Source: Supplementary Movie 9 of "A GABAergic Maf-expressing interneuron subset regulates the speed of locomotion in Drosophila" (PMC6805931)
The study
The authors map the TJ-expressing neurons of the larval nerve cord, switch on subsets of them defined by neurotransmitter, and examine how freely moving larvae behave.

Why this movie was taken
It tests the TJ+ cholinergic interneurons. A third-instar (L3) larva carries lexAop>stop>dTrpA1, ChAT-LexA and TJ-Flp, so the heat-activated channel TrpA1 is made only in cells that are both cholinergic and TJ-expressing. At 23°C the channel should be inactive; at about 31°C it should activate these neurons. The opening card gives the genotype, L3 and 23°C; a later part at 31°C is expected from the assay but is not confirmed from the frames available. Single view of one larva, pale on a dark background, with no fluorescent marker. In the manual assay, larvae crawl on a grape-juice agar plate under a binocular microscope and are scored for 30 s at each temperature. No clock or scale bar is visible in the frames available; playback speed is not stated.

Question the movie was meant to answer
Does activating these neurons change the larva's posture or movement, and if so, how?

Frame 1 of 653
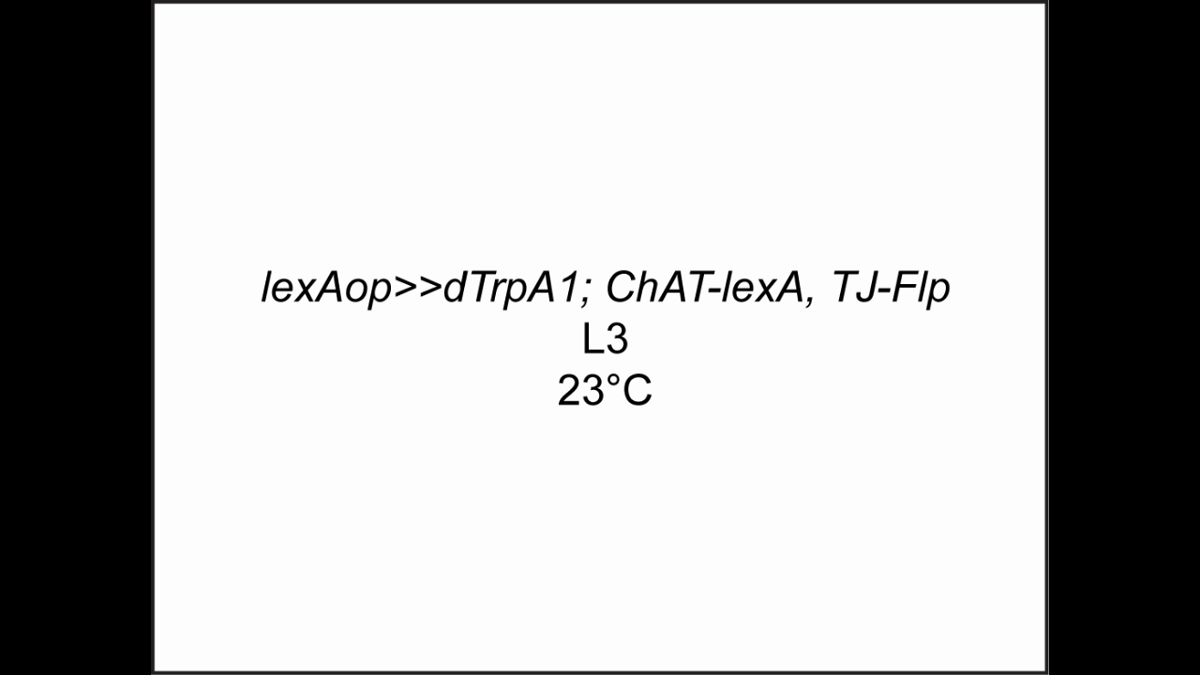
The system is the crawling circuit of a third-instar Drosophila larva. In the larval nerve cord, segmentally repeated interneurons drive and time motor neurons, which excite body-wall muscles through glutamate. In forward crawling, contraction passes from tail to head, one segment after another, while other circuits produce pauses, head sweeps, turns and backward waves. Acetylcholine is the main fast excitatory transmitter of the fly's central nervous system, so cholinergic interneurons probably excite their targets, although those targets may themselves be inhibitory.

The experiment singles out the cholinergic cells that also express Traffic Jam. ChAT-LexA drives the transgene in cholinergic cells, and TJ-Flp removes the stop cassette only where TJ is or has been expressed, leaving dTrpA1 in the overlap. Warmed above roughly 25–27°C, this cation channel opens and depolarizes the neurons, so forced firing could disturb wave order, bias direction or lock posture.

No animal is visible yet: the card gives the genotype, L3 and 23°C. At that temperature the channel should be largely closed and the neurons should follow their natural inputs, so the coming segment should supply this larva's baseline. Heat itself alters crawling, so any later change would need comparison with heated control larvae lacking the channel.

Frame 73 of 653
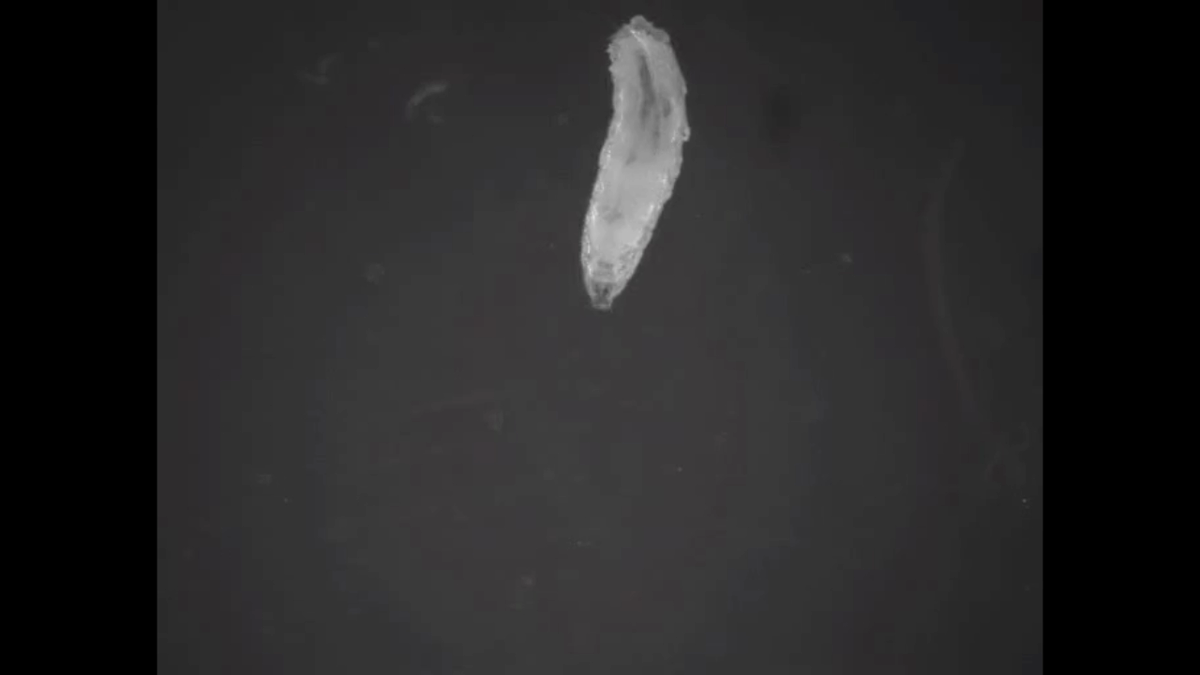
At the baseline temperature, the larva holds a long, only gently curved posture, so its body-wall muscles are not locked into shortening or a tight bend. The tapered end with small dark structures is probably the head, with its mouth hooks and pharyngeal skeleton; the blunter opposite end would be the tail. The dark streaks in the rear half are probably gut contents seen through the translucent body wall.

The slight bend implies that the two sides of the body differ a little in length, as happens when longitudinal muscles on one side shorten more during ordinary steering. Folds along the flanks reflect the segmented, pressurised body wall on which these muscles pull. This posture fits a nerve cord in which dTrpA1 is closed and the TJ+ cholinergic neurons follow natural input. One posture cannot show whether a peristaltic wave is running, or in which direction; displacement in later frames must test that.

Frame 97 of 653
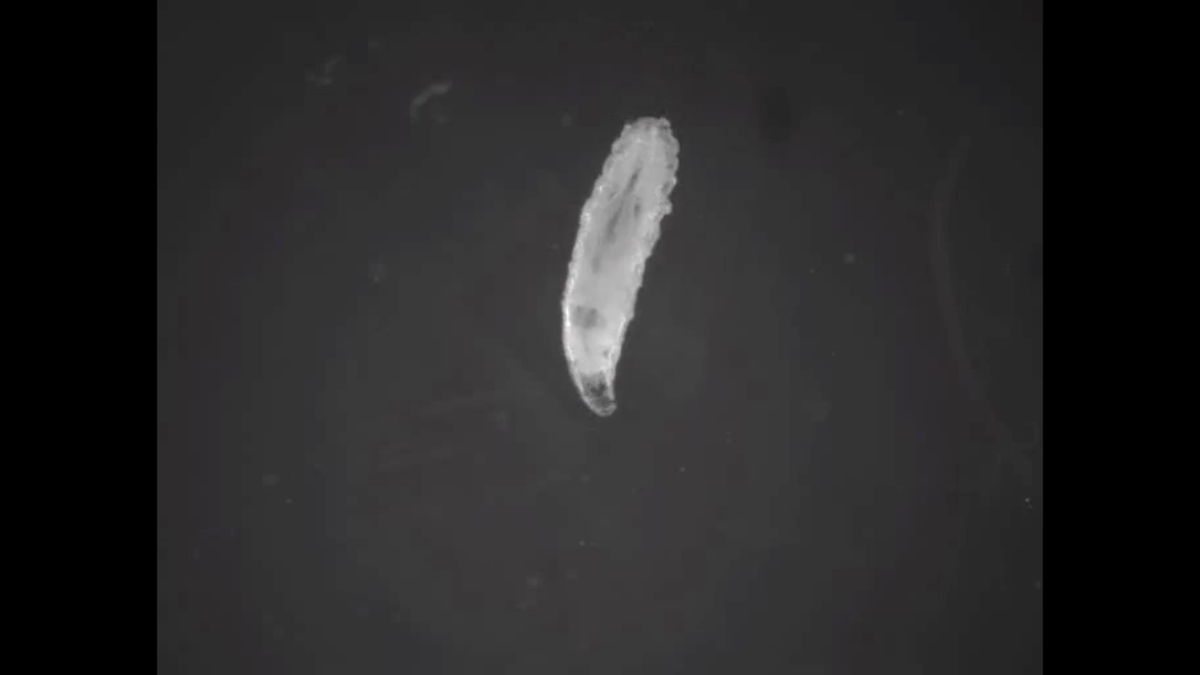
The larva crawls forward in about two strides, as expected when the baseline wave generator is working. It moves head-first by about a third of a body length while overall length changes little, which supports the earlier head identification. Tail, a dark internal patch and head first advance together by nearly equal amounts; tail and patch then nearly stop while the head alone stretches on into a narrow snout. After a brief hold, all three move forward again.

In other work on larval crawling, head and tail appear mechanically coupled through the fluid-filled body cavity, the "visceral piston" (PMC6636753). The joint advance of the two ends and the patch fits this, although the film opens with the stride already under way, so it cannot show which part started. Individual segmental contractions are not resolved here.

The rear bend straightens and the head ends slightly curved to one side, probably ordinary steering through unequal left and right muscle shortening. The TJ+ cholinergic neurons are presumably following natural input at 23°C, although their activity is not measured.

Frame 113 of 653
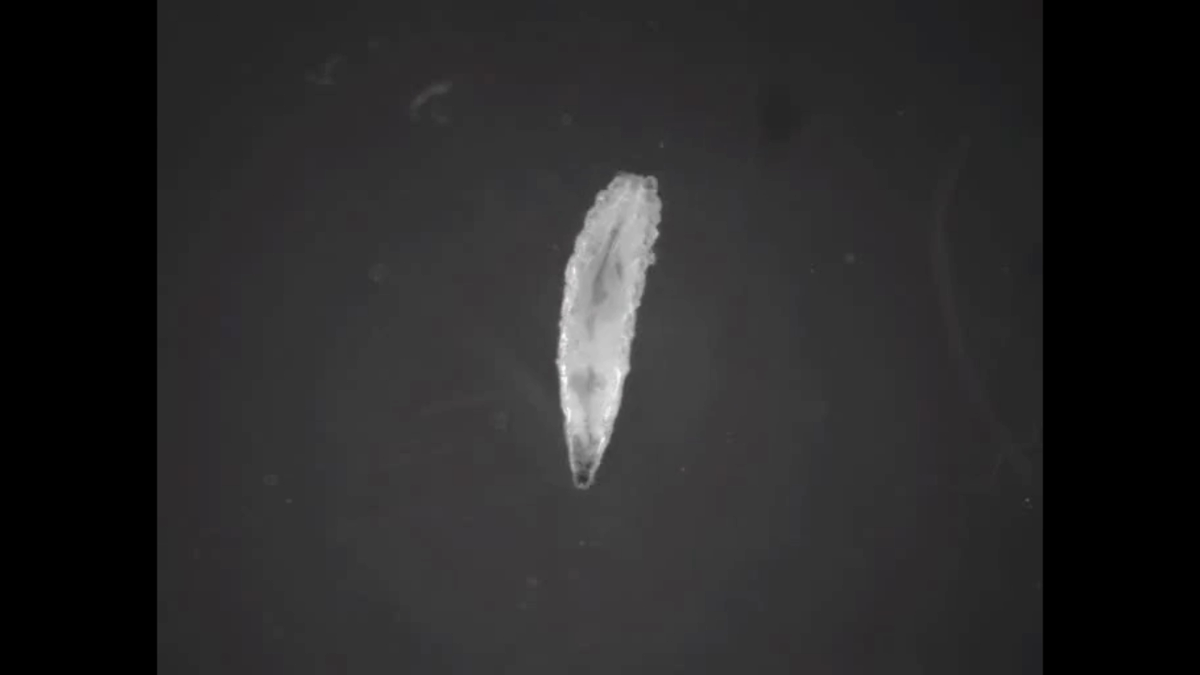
The baseline crawling rhythm pauses briefly, then produces what looks like one more forward stride, so the larva's locomotor circuit is still coordinating tail and head. The head first stretches into a thin snout and goes no further while the tail stays almost still. Tail and dark internal patch then creep forward behind a slower head, shortening and blunting the front segments. About half of the tail's travel, and most of the head's, falls at the very end, leaving the larva about a fifth to a quarter of a body length ahead and slightly longer. The film probably skips some time at that point, so the speed of this last advance should not be read as muscle speed.

The shortening in front of the patch suggests that the rear and viscera advance before the head is released, probably while the mouth hooks or front segments grip the agar, although grip itself is not visible. Head and trunk also straighten, so the earlier bend was transient steering. A short hold followed by renewed crawling is ordinary behaviour and provides a useful comparison for any lasting arrest.

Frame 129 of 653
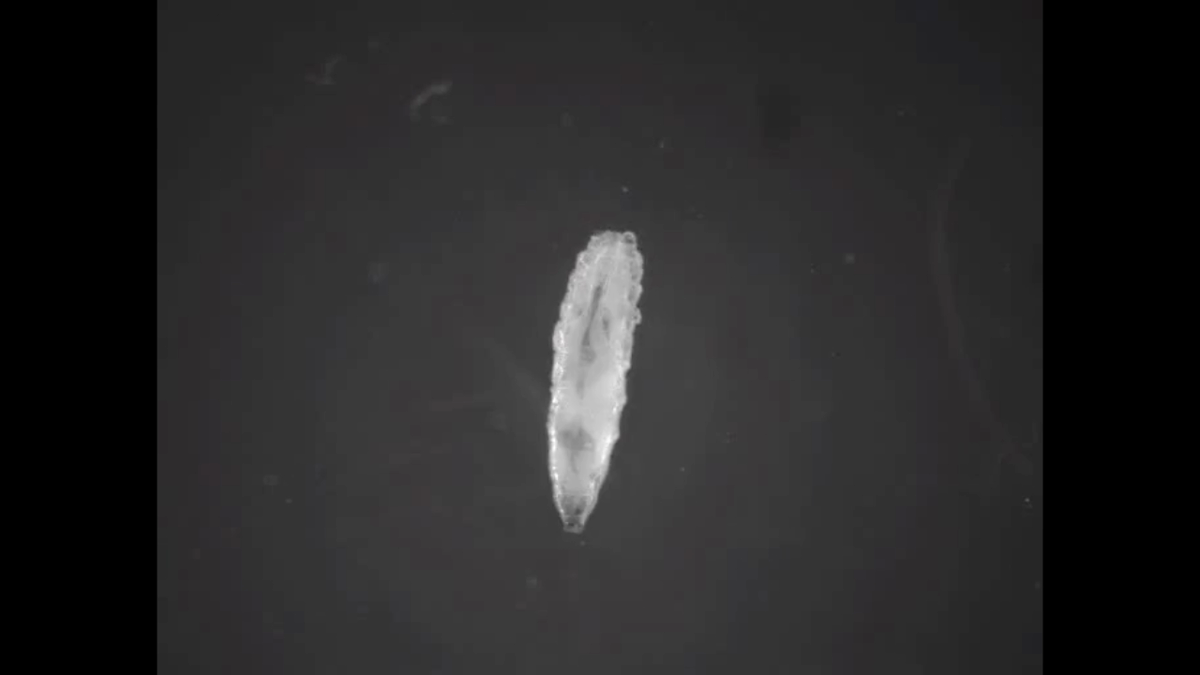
The larva's locomotor circuit produces another hold-then-advance cycle, so the 23°C baseline continues as intermittent forward crawling. The head first stays almost fixed while tail and dark internal patch creep forward; the snout draws in and becomes blunt, consistent with shortening of the front segments. By the time the head moves, tail and patch have already covered more than half of their distance. Most of the head's advance comes at the end, together with the rest of the tail's. Some time is probably skipped there, so its suddenness is not biological.

The tail and patch each travel nearly a fifth of a body length, but the head somewhat less. The body ends slightly shorter and the patch lies closer to the snout, so head extension probably lags behind delivery of the rear and viscera, and the stride may be unfinished. This again fits release of the head late in the cycle, though segmental waves and gripping of the agar are not resolved.

The trunk remains nearly straight, with no lasting bend or arrest. This is the coordination expected if dTrpA1 is closed in the TJ+ cholinergic neurons.

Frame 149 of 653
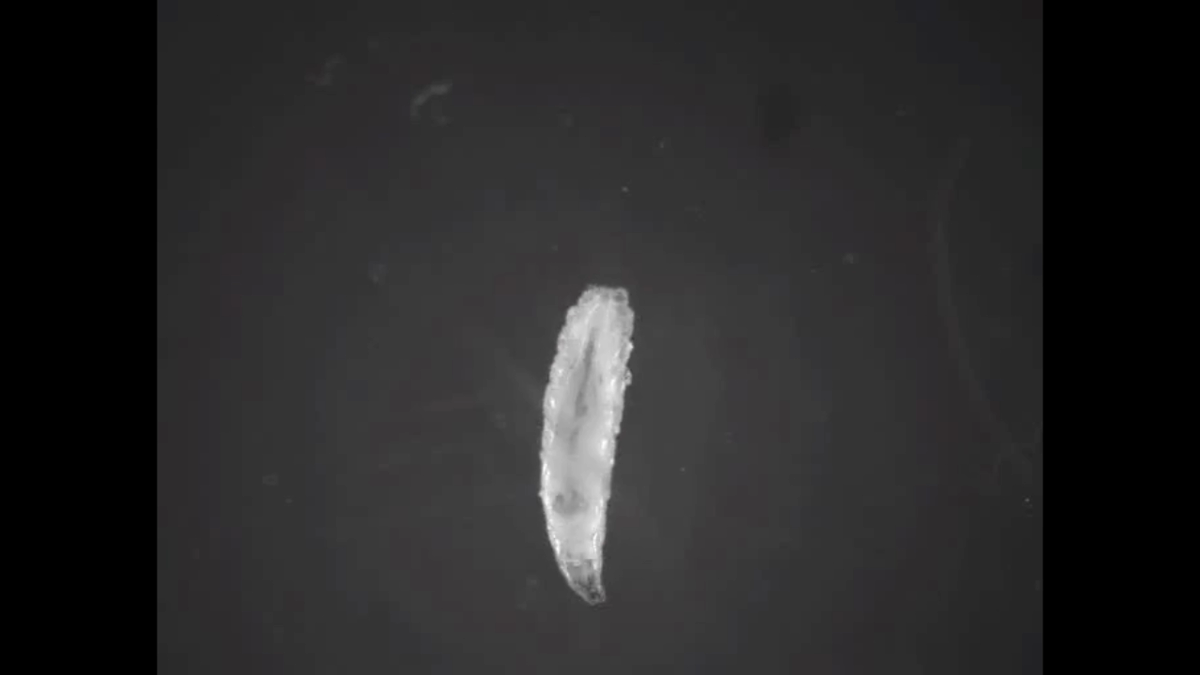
The larva adds steering to its 23°C baseline crawl, turning its head to one side before and during the next forward advance. The snout first extends slightly, completing the head extension that lagged in the last stride. Head, tail and dark internal patch then nearly stop. Toward the end of this hold, the head tip bends to one side, and tail, patch and head surge forward together while the bend spreads into a gentler curve of the front segments.

Longitudinal muscles on the inside of the bend are probably contracting more strongly in the head and thorax, while the rear keeps advancing along the old heading. The head travels nearly a quarter of a body length and the tail a little less, so the body lengthens slightly. Bending is thus combined with forward propulsion, an ordinary shallow turn rather than a locked posture. This is useful baseline: brief holds and mild curves occur in this larva without heat activation of the TJ+ cholinergic neurons.

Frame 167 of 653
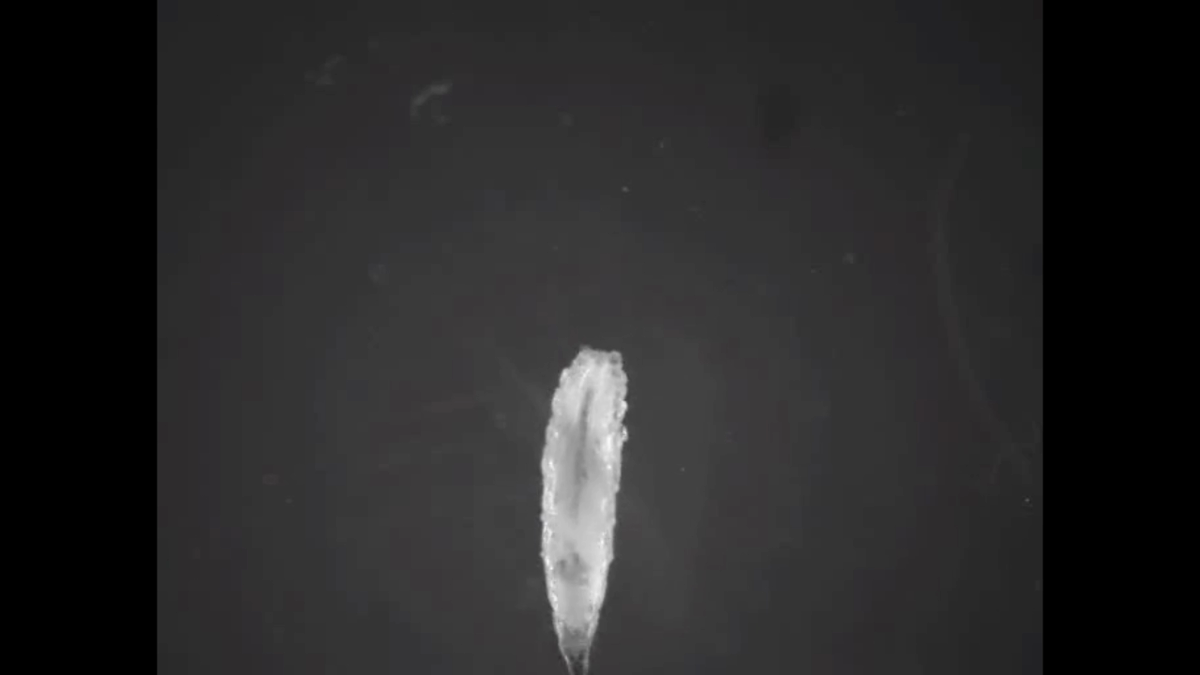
The larva's crawling circuit abandons the turn and returns to straight forward crawling. The head straightens as the snout extends at the start, so left and right muscle shortening in the front segments probably evens out. The bend in my last note was therefore a brief head deflection that barely changed the heading, rather than a completed turn.

After a hold, another stride begins. Tail and dark internal patch start forward while the head tip advances little, and the front segments become short and rounded as the head draws in. Tail, patch and head then surge together, and the head finishes by stretching into a narrow snout that reaches the edge of the view. Tail, patch and head each gain a little over a fifth of a body length, the head at least slightly more than the others.

This repeats the earlier order, rear and viscera first and head extension last, so coordination remains intact at 23°C, with no sign of forced posture.

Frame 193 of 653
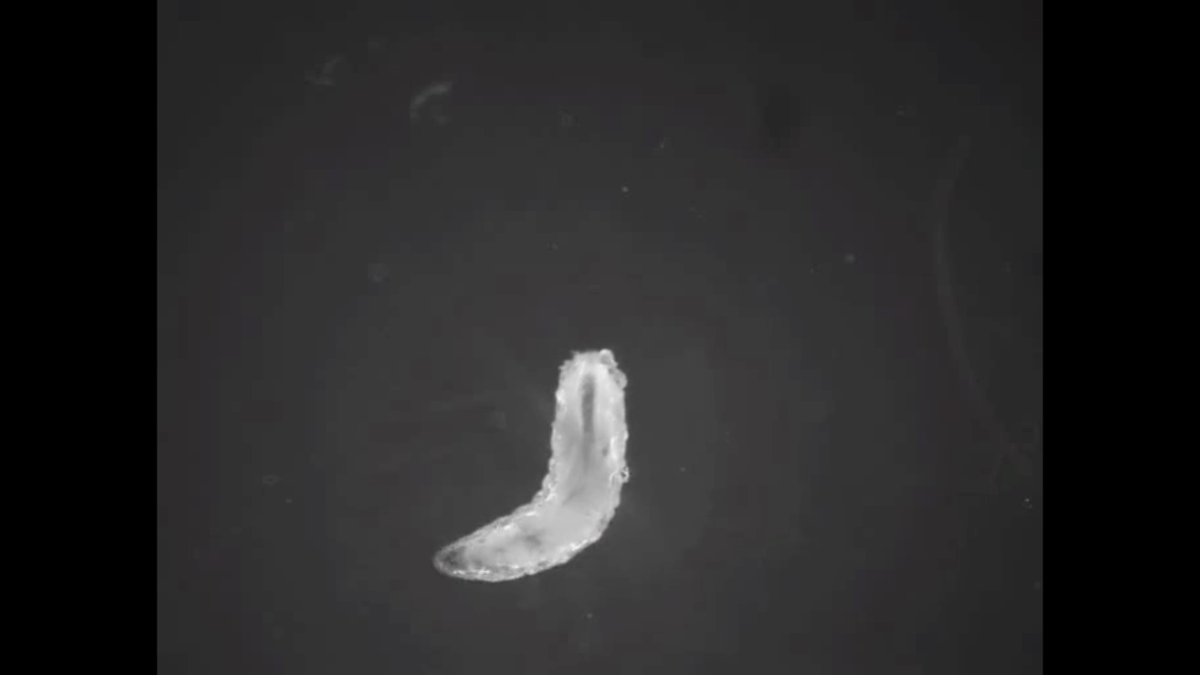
The larva's circuit switches from peristaltic crawling to a large head sweep, the usual way a larva redirects itself before a new stride. The tail stays almost in place throughout, so forward propulsion has stopped. After a short hold the head draws back from full extension and becomes blunt, then swings to one side. The bend deepens and spreads into the mid-body until the head tip hooks back past a right angle. The front then partly unbends and stretches into a narrow snout along the new direction.

Longitudinal muscles on the inner side of the front and middle segments probably shorten strongly while those opposite lengthen, and the rear serves as an anchor. In other work, thoracic circuits generate such sweeps and the larva samples its surroundings during them.

A sharp bend can therefore occur in the 23°C segment, with dTrpA1 presumably closed. Its partial relaxation shows it is not locked; only the next stride will show whether the tail follows.

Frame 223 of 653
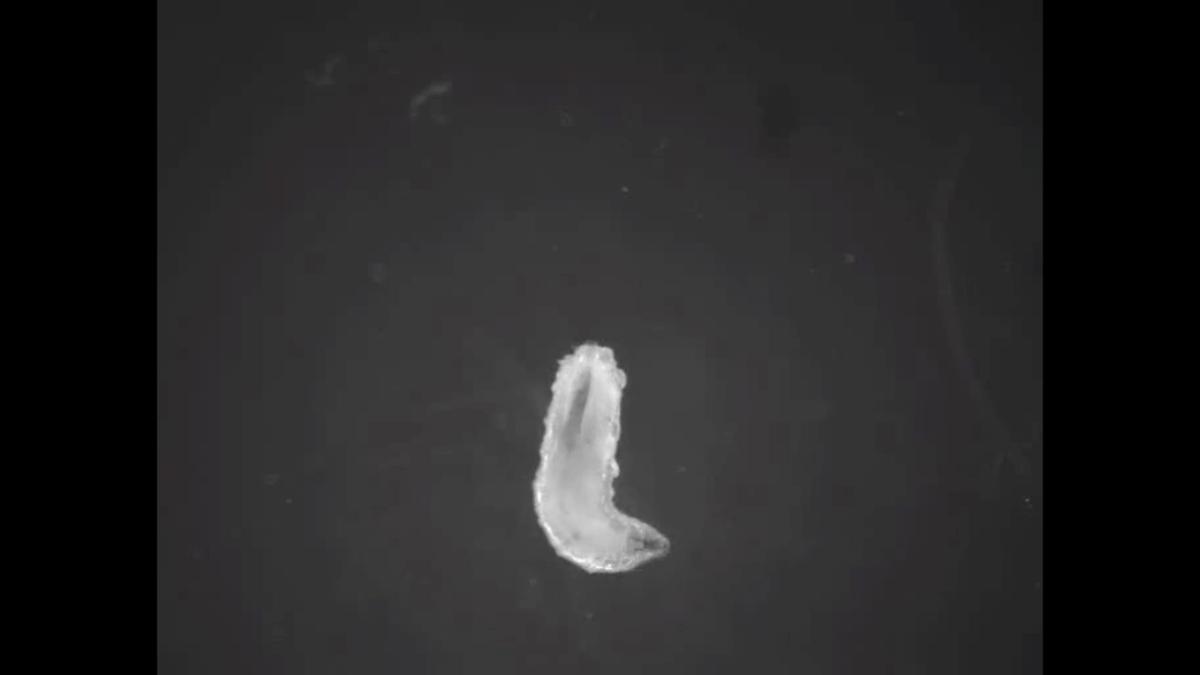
The larva rejects the direction of its first head sweep and casts its head to the opposite side, so the circuit is still choosing a heading rather than launching a stride. The snout first reaches a little further along the old direction while the bend opens slightly. The head then draws back and swings quickly through the straight position into a new bend of about a right angle on the other side. The tail stays nearly fixed, probably serving as an anchor.

Longitudinal muscle shortening has probably switched sides in the front segments, with the earlier inner side relaxing and lengthening; the trunk straightens before bending the other way. In other work, larvae compare sensory input between successive casts and accept or reject each one, which may be happening here, though no stimulus is visible.

This reversal shows that both sides can bend strongly and release within the baseline segment, so a single sharp bend cannot count as a TrpA1 effect.

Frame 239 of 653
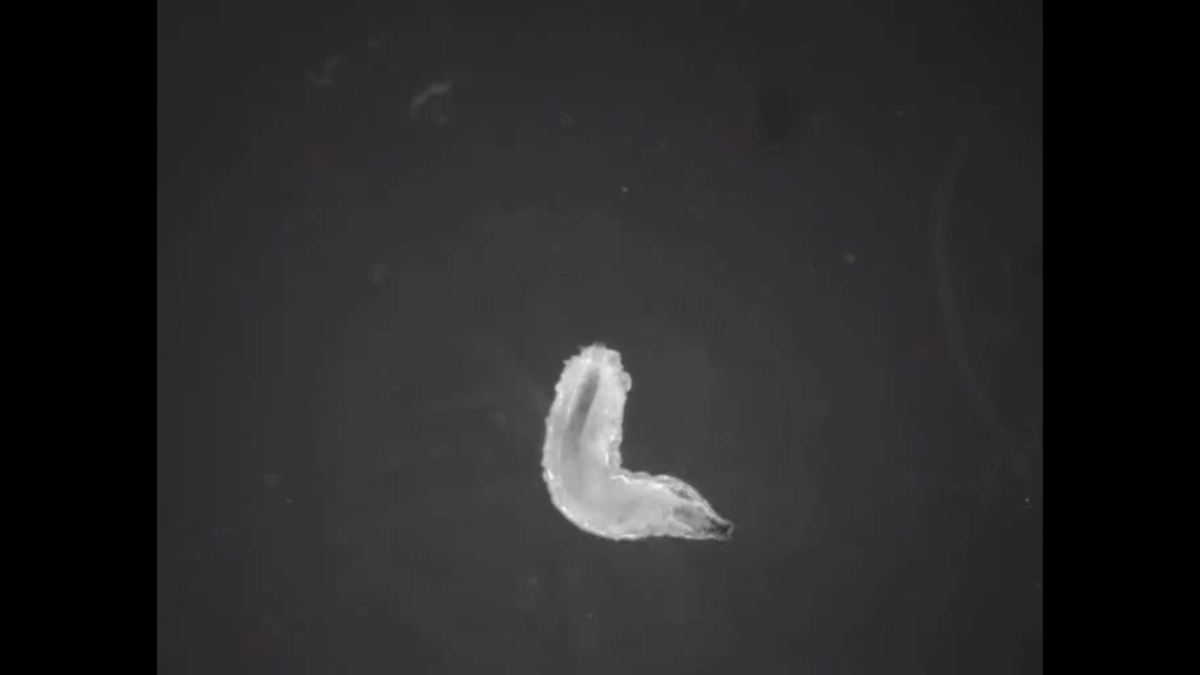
The larva stays on this second side, probing it and drawing more of its body into the new direction, though it has not yet launched a stride. After a brief hold the head swings abruptly deeper into the bend, hooking past a right angle with a narrow snout. It then eases partly outward and blunts, before the front segments quickly lengthen and the snout reaches out and away from the tail, where it nearly stops.

The tail stays almost fixed, but the bend now lies closer to it, so middle segments have joined the reoriented front. The head tip curves slightly opposite to the mid-body bend, which suggests that inner-side muscles relax in the head and thorax while those farther back stay shortened. Left-right muscle balance is therefore probably set separately along the body.

The outward reach may let the mouth hooks take a new hold, although grip is not visible. Such flexible adjustment belongs to this larva's baseline; acceptance of the heading still depends on the tail following.

